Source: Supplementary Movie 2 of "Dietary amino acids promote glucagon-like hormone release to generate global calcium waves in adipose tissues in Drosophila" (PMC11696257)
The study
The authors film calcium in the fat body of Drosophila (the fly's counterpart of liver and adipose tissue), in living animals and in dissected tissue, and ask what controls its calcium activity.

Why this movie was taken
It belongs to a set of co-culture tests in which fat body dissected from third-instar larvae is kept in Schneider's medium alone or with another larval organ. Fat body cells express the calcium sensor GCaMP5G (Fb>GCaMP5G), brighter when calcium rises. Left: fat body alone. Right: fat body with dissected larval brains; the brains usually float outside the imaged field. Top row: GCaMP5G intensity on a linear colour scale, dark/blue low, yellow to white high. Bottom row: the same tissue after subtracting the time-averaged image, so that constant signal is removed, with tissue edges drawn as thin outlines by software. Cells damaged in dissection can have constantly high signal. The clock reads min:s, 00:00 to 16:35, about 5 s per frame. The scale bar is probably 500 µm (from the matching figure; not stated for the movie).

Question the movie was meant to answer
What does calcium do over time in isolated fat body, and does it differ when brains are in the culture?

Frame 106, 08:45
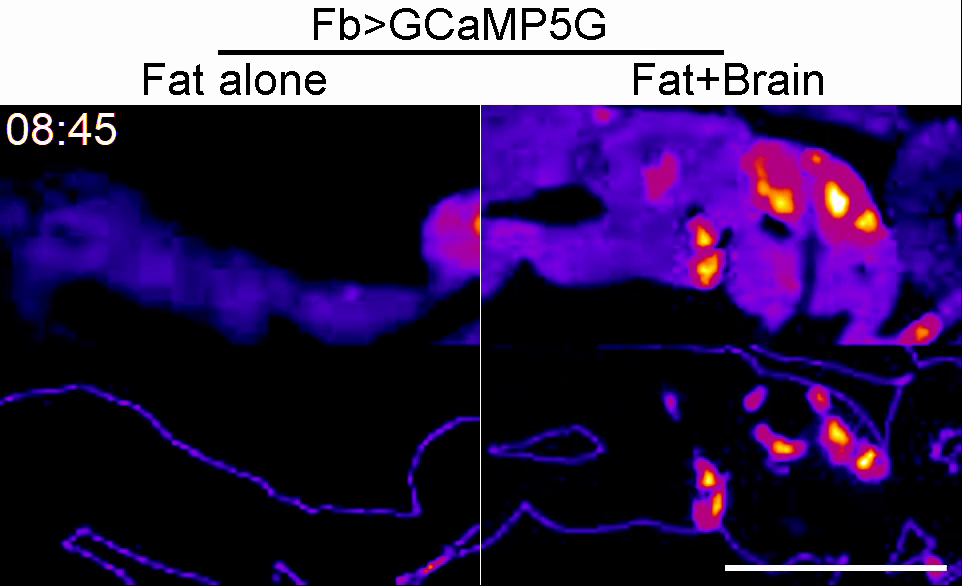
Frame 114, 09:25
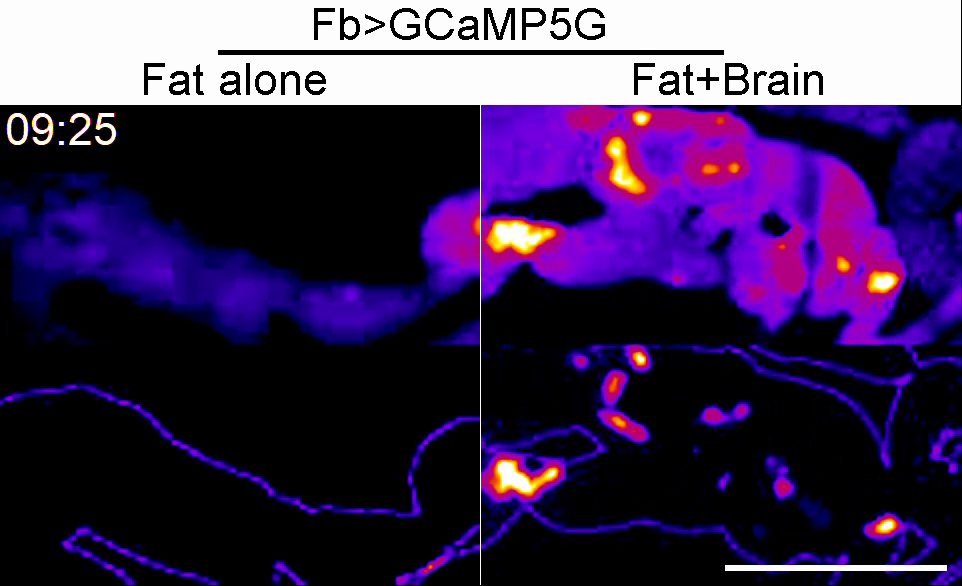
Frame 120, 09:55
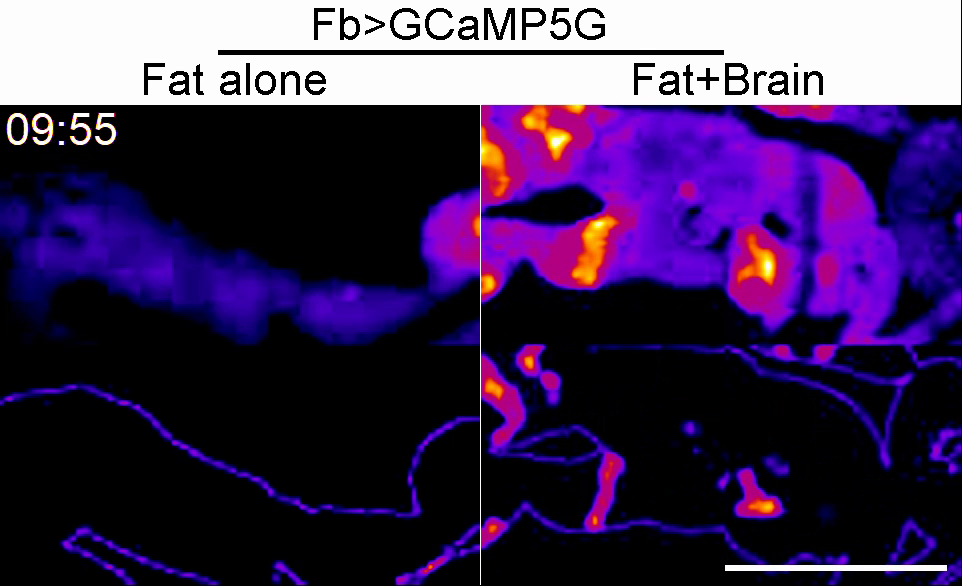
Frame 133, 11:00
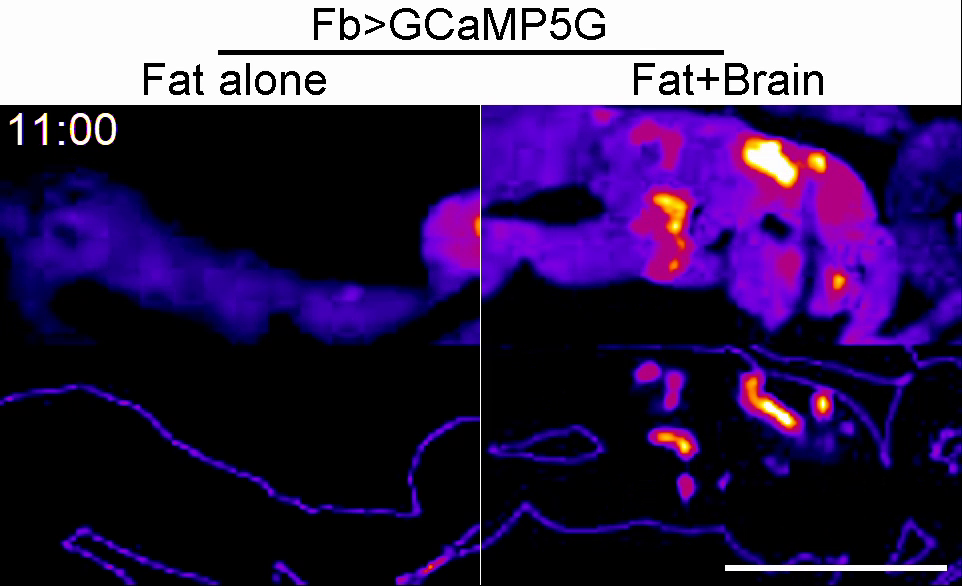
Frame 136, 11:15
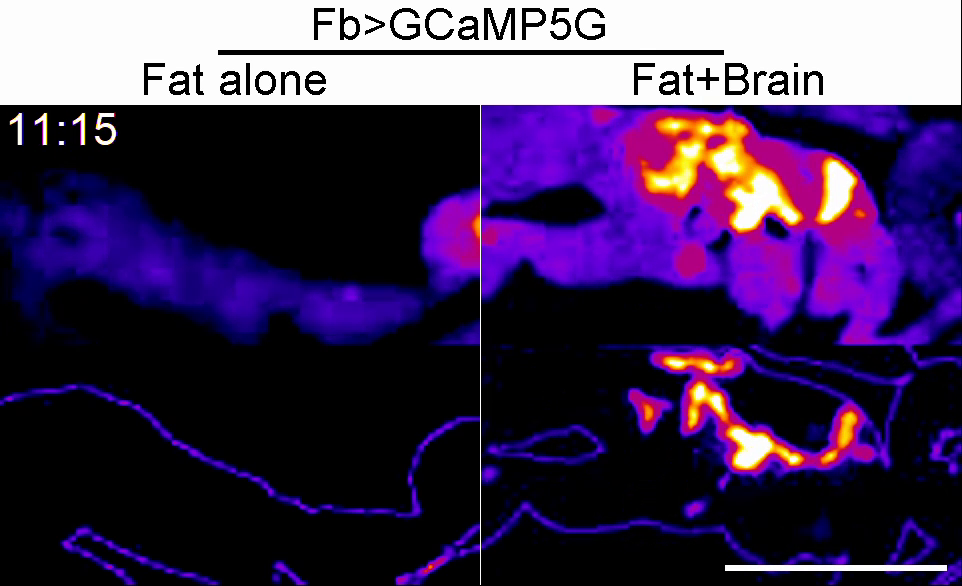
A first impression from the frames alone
Broken wave pieces shrink and travel as small foci, then re-expand, and no sustained spiral is apparent. Seen: a collision remnant crept as a spot from about 08:10 and opened into a broken ring by 09:00. The strip front narrowed to a focus by 10:30, slowed, and became a column by 10:50. Other free-ended fragments at 07:05 and 09:25 also shrank. Established: in strongly excitable media broken fronts usually curl into spirals, while in weakly excitable media wave segments contract, and strongly curved fronts travel slower. Inference: this tissue may sit near the limit of propagation, so a focus of one or a few cells dies or regrows depending on local recovery. This would favour transient, wandering waves over lasting re-entry.

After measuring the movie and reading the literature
Calcium wave pieces shrink; few regrow
In one piece of fly fat tissue cultured with brains, two calcium wave pieces shrank to a few cells and then grew again while cells around one spot fired in circular order for about two turns, but what makes a piece die, regrow or turn was not settled.

Fat body kept with brains is crossed by repeated calcium waves, each spot firing about every 27 frames, or 135 s; fat alone is nearly still. The first reader saw wave pieces shrink to foci, travel and regrow. For the two pieces traced, 2 of 2, this is real. A remnant left after two waves merged fell from 1669 to 490 px between frames 102 and 108, creeping up and left, then opened into a ring. A strip front fell from 4906 to 1505 px by frame 128 and became a column. Regrowth is uncommon: an automatic tracker found 0 regrowing of 14 episodes below 800 px, and 1 of 8 at a looser limit. It misses pieces at the crop edge and does not tell death from merging.

Why some regrow is not settled. Both traced pieces shrank beside tissue that had just fired and widened where it had rested longer. As a general rule this failed. Once a wave's own tail was left out, growth followed recovery in only 3 of 6 time blocks, and pieces that did not regrow often had recovered tissue around them. An earlier, stronger association was largely that tail. The reader's critical size is not shown either: small pieces vanish more often, but size predicts growth weakly within blocks, and the strip front did not slow when smallest.

'No sustained spiral' is right for the whole movie but leaves something out. Around a spot beside the gap, firing goes round in order about twice, frames 86 to 145. A phase singularity lasts 48 frames with moderate smoothing, longer than in any of 64 simulated tissues without re-entry. With light smoothing it splits into two, and 2 of 40 simulated tissues last longer than the real maximum of 24. Waves from left and right joined the circuit. Movie 5 control tissue gave singularities of about 100 frames without clean rotation, so lifetime alone proves nothing. Brief re-entry is therefore a possibility, in one tissue.

The paper calls these waves random and excitable, models inactivating IP3 receptors, and simulates free-ended fronts; wing-disc work already invokes refractory, coupled cells. What is new is small: a measured description of two pieces. Tracing firing order and fragment fate from raw data in several control fat bodies, with focus checked, would decide between recovery, size and anatomy.

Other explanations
1. Critical size (first reader), about 30%. For: death in 20 s falls from 0.25 to 0.07 with area; 0 of 14 pieces below 800 px regrew, although tissue around the 9 measured was mostly recovered. Against: the hand-traced focus regrew from 490 px; activation next to a front hardly depends on component size except in tissue silent >28 frames (0.52 to 0.92); within blocks growth-area correlation is weak (-0.23 to 0.09); no slowing at smallest size.
2. Local pacemaker makes the 09:00 ring, about 30%. For: rings recur there at frames 12, 35, 177 and (190,10) often fires early. Against: gap-free track 102-109.
3. Anatomy holds or narrows waves, about 25%. For: singularities near (166,55) at frames 22-48 and 95-142, by the gap tip and holes. Against: strip waves at 150-160 and 185-197 cross the same x near full height.
4. Apparent rotation from separate waves, about 60%. For: waves joined from left at 115-119 and right at 132-137; the singularity splits with light smoothing; Movie 5 shows long singularities without clean rotation. Against: nulls above.
5. Focal plane exit, about 5%: outlines stay put by eye; not measured.

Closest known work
Nearest opened: PMC11696257 (source, by passages): same tissue, excitable model, simulated free-ended fronts; left as new is only a measured shrink-and-regrow of two pieces and a possible two-turn circuit. PMC5317010 (opened by passages): wing-disc Ca2+ waves explained by refractory, coupled cells; other organ, no spiral hit. PMC4980486 and PMC8601605 (opened, no match for spiral, refractory, rotat): wing-disc waves. PMC2720971 (abstract only): critical scale of propagation in a model cable. PMC11584638 (abstract only): wave breaks in excitable media.

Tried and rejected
Recovery gating as a general rule: withdrawn. Singularity lifetime as proof of rotation: rejected, because Movie 5 gives about 100 frames without clean rotation. Slowing at smallest size: not seen. Noise or splicing: rejected. Singularities at (287,117), frames 147-184, not used: folded patch with high baseline. Not done: direct focus test, curvature-speed measurement, fragments in Movies 3 and 15, the 07:05 and 09:25 pieces.

